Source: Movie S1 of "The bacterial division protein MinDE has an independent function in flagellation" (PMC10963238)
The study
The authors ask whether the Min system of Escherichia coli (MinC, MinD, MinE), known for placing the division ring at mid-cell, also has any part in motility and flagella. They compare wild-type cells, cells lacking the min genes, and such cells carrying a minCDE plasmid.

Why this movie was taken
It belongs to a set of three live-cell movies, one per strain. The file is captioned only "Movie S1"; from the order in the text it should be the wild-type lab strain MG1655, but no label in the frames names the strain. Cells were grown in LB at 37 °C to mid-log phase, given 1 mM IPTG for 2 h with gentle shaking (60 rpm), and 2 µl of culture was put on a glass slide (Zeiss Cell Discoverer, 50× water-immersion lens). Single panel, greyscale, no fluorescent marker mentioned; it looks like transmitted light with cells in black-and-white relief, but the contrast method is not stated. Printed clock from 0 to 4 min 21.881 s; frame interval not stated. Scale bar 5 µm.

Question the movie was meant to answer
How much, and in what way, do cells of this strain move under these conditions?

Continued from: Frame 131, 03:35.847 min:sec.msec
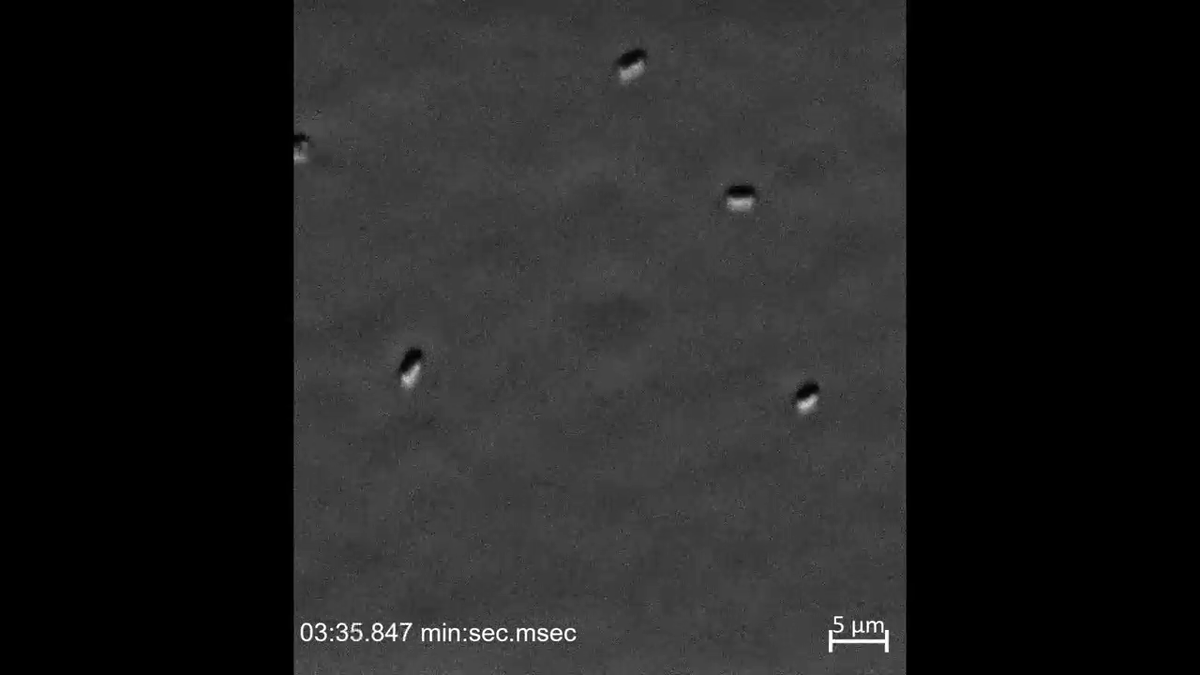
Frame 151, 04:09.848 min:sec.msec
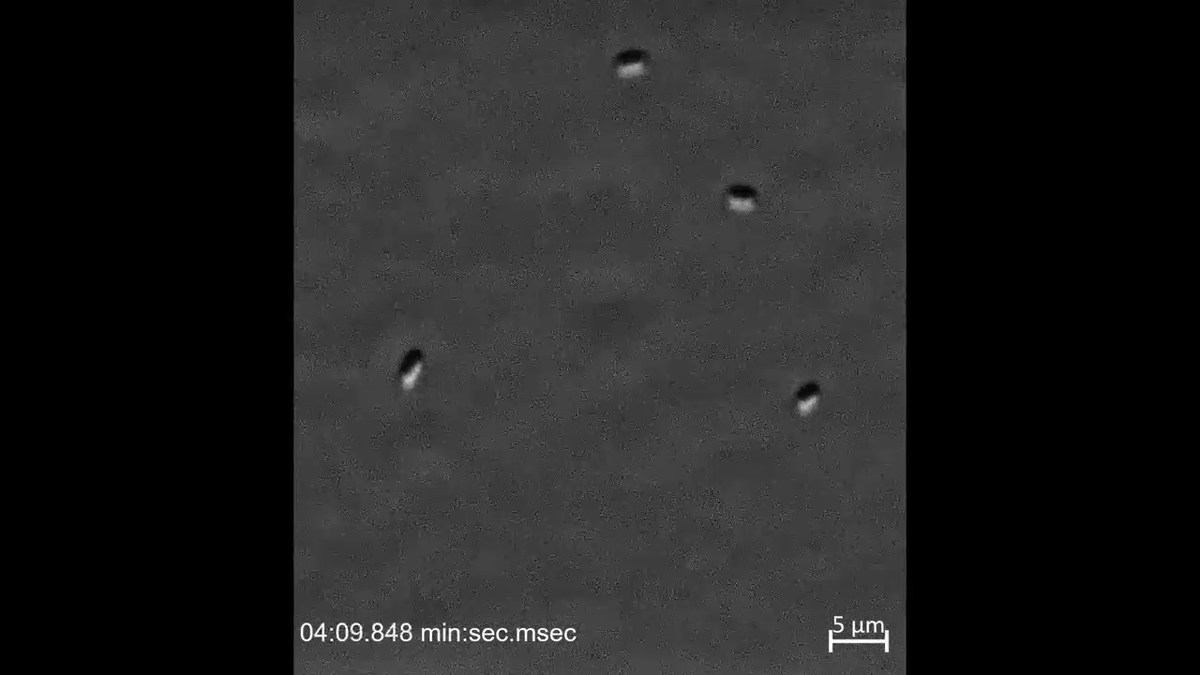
The pivoting cell remains attached but now swings about its other end, so its hold on the glass has changed. Between 220 and 224 s it turns back by roughly 15-20°: the pole that had stayed nearly fixed moves about 0.5 µm, while the formerly swinging pole moves only about 0.1 µm. It then rests about 10° from level to 250 s, an angle between its original tilt and the range over which it had rocked. A change of pivot from one pole to the other is hard to explain with a single flagellum or adhesin at one end. It fits several contacts along the body that give and re-form under thermal jostling, although a motor repeatedly stalled by such contacts remains possible.

A second adhered cell tilts by about 5-10° from around 226 s, one end shifting about 0.2 µm, so its grip has probably loosened slightly; the other two do not measurably turn.

The border cell withdraws to a sliver by 220 s, shifts under 1 µm along the border, and is gone by 250 s. It was therefore not firmly stuck, as I suggested last time, but its slow pace still allows weak contact with the glass before it drifted or pivoted out of view. No cell runs, and only attached cells remain in view.

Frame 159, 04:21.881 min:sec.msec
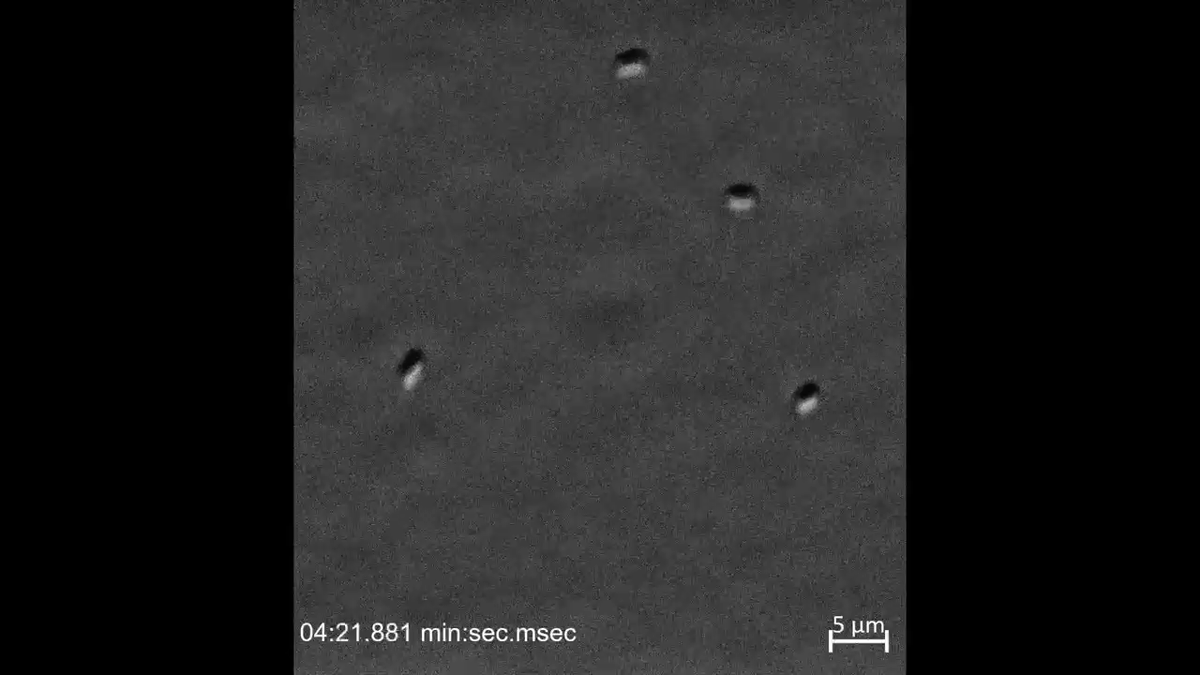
The four attached cells stay held to the glass through the last 12 s, and no loose cell returns. The pivoting cell keeps its angle to within a few degrees, so its remaining or re-formed contacts now hold it. The second cell, which had tilted, swings back to about its original angle between 254 and 260 s, so it was still held and its contacts let it return, as the pivoting cell did earlier. All four have lost contrast gradually over the movie, so this is probably slow focus drift rather than cells lifting off.

Over 4 min 22 s, this field shows adhesion, occasional pivoting of attached cells and wandering of a few loose cells at roughly 0.1-0.25 µm²/s, which thermal motion can explain. No sustained run appears in the sampled moments. If this is the wild type, intact Min function was not enough to make these few cells visibly swim here. Adhesion, low flagellar expression or idle motors could each be responsible. Whether Min affects motility needs the other strains and many more free cells, with faster sampling to catch brief swims.

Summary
E. coli swims when proton-driven motors turn its flagella as a bundle. The Min system instead oscillates on the membrane and restricts FtsZ to mid-cell. Neither flagella nor Min proteins are visible here; only body movement is.

Four short rods stayed attached to the glass from 0 to 4:22. One probably lost some contacts: it kept its angle until 180 s, swung about 20° by 182 s, rocked until 200 s with one pole nearly fixed, and was almost back in its original pose by 202 s. Between 220 and 224 s it turned again, this time about the other end. A second tilted 5-10° from about 226 s and returned by 260 s.

Probably two loose cells wandered near one border, their identities uncertain after each disappearance. They turned, changed depth and shifted about 0.2–2 µm per 2 s, with one uncertain larger step near 68 s. The best-followed one gave roughly 0.1–0.25 µm²/s. No loose cell remained by 250 s. Thermal motion can explain all of this.

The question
Partly. These cells move little: four are held on the glass, two of them pivoting at times, and the loose ones reorient and wander without directed travel. The frames at 0 and 9.85 s show the attached cells unmoved while the suspended body shifts only a few micrometres; those at 1:41.8 and 2:09.8 show a loose cell still near the same border; that at 4:21.9 shows the attached four remaining. No run appears. In Movie S2 of the same paper, sampled every 2 s too, bodies often turn up in mid-field more than 1 µm from anything in the previous image; here none does, so such sampling can reveal fast-moving cells.

The movie cannot give the strain's motility. It has about six cells, one field and samples 2 s apart, and adhesion hides motor activity. The strain is unlabelled. Movie S2 contains filaments and very short cells, so it is probably the min mutant, but one field per strain cannot establish Min's role.

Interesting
1. One attached cell pivots first about one pole and later about the other, and once returns to its original pose. Several adhesive contacts breaking and re-forming would explain this better than a single polar flagellum or adhesin. I am confident of the pivots, less so of the change of pivot end, and not of the cause. Fast imaging with labelled filaments, comparing wild-type, fim, fliC and motA mutants, would separate adhesion from motor torque.

2. A loose cell turned while its centre stayed within about 0.8 µm for 10 s near 130–140 s, its steps nearly cancelling. This could be a brief tether or drag near glass; confidence is low because its step sizes were ordinary and chance could do it. Three-dimensional tracking on passivated and bare glass would test it.

3. The cells are only about 2–2.5 µm long, shorter than E. coli growing fast in LB usually is. After 2 h of induction they may be leaving fast growth, and motility may depend on growth phase. This is a guess. Measuring optical density and proton motive force, and re-imaging after dilution into fresh medium, would test it.

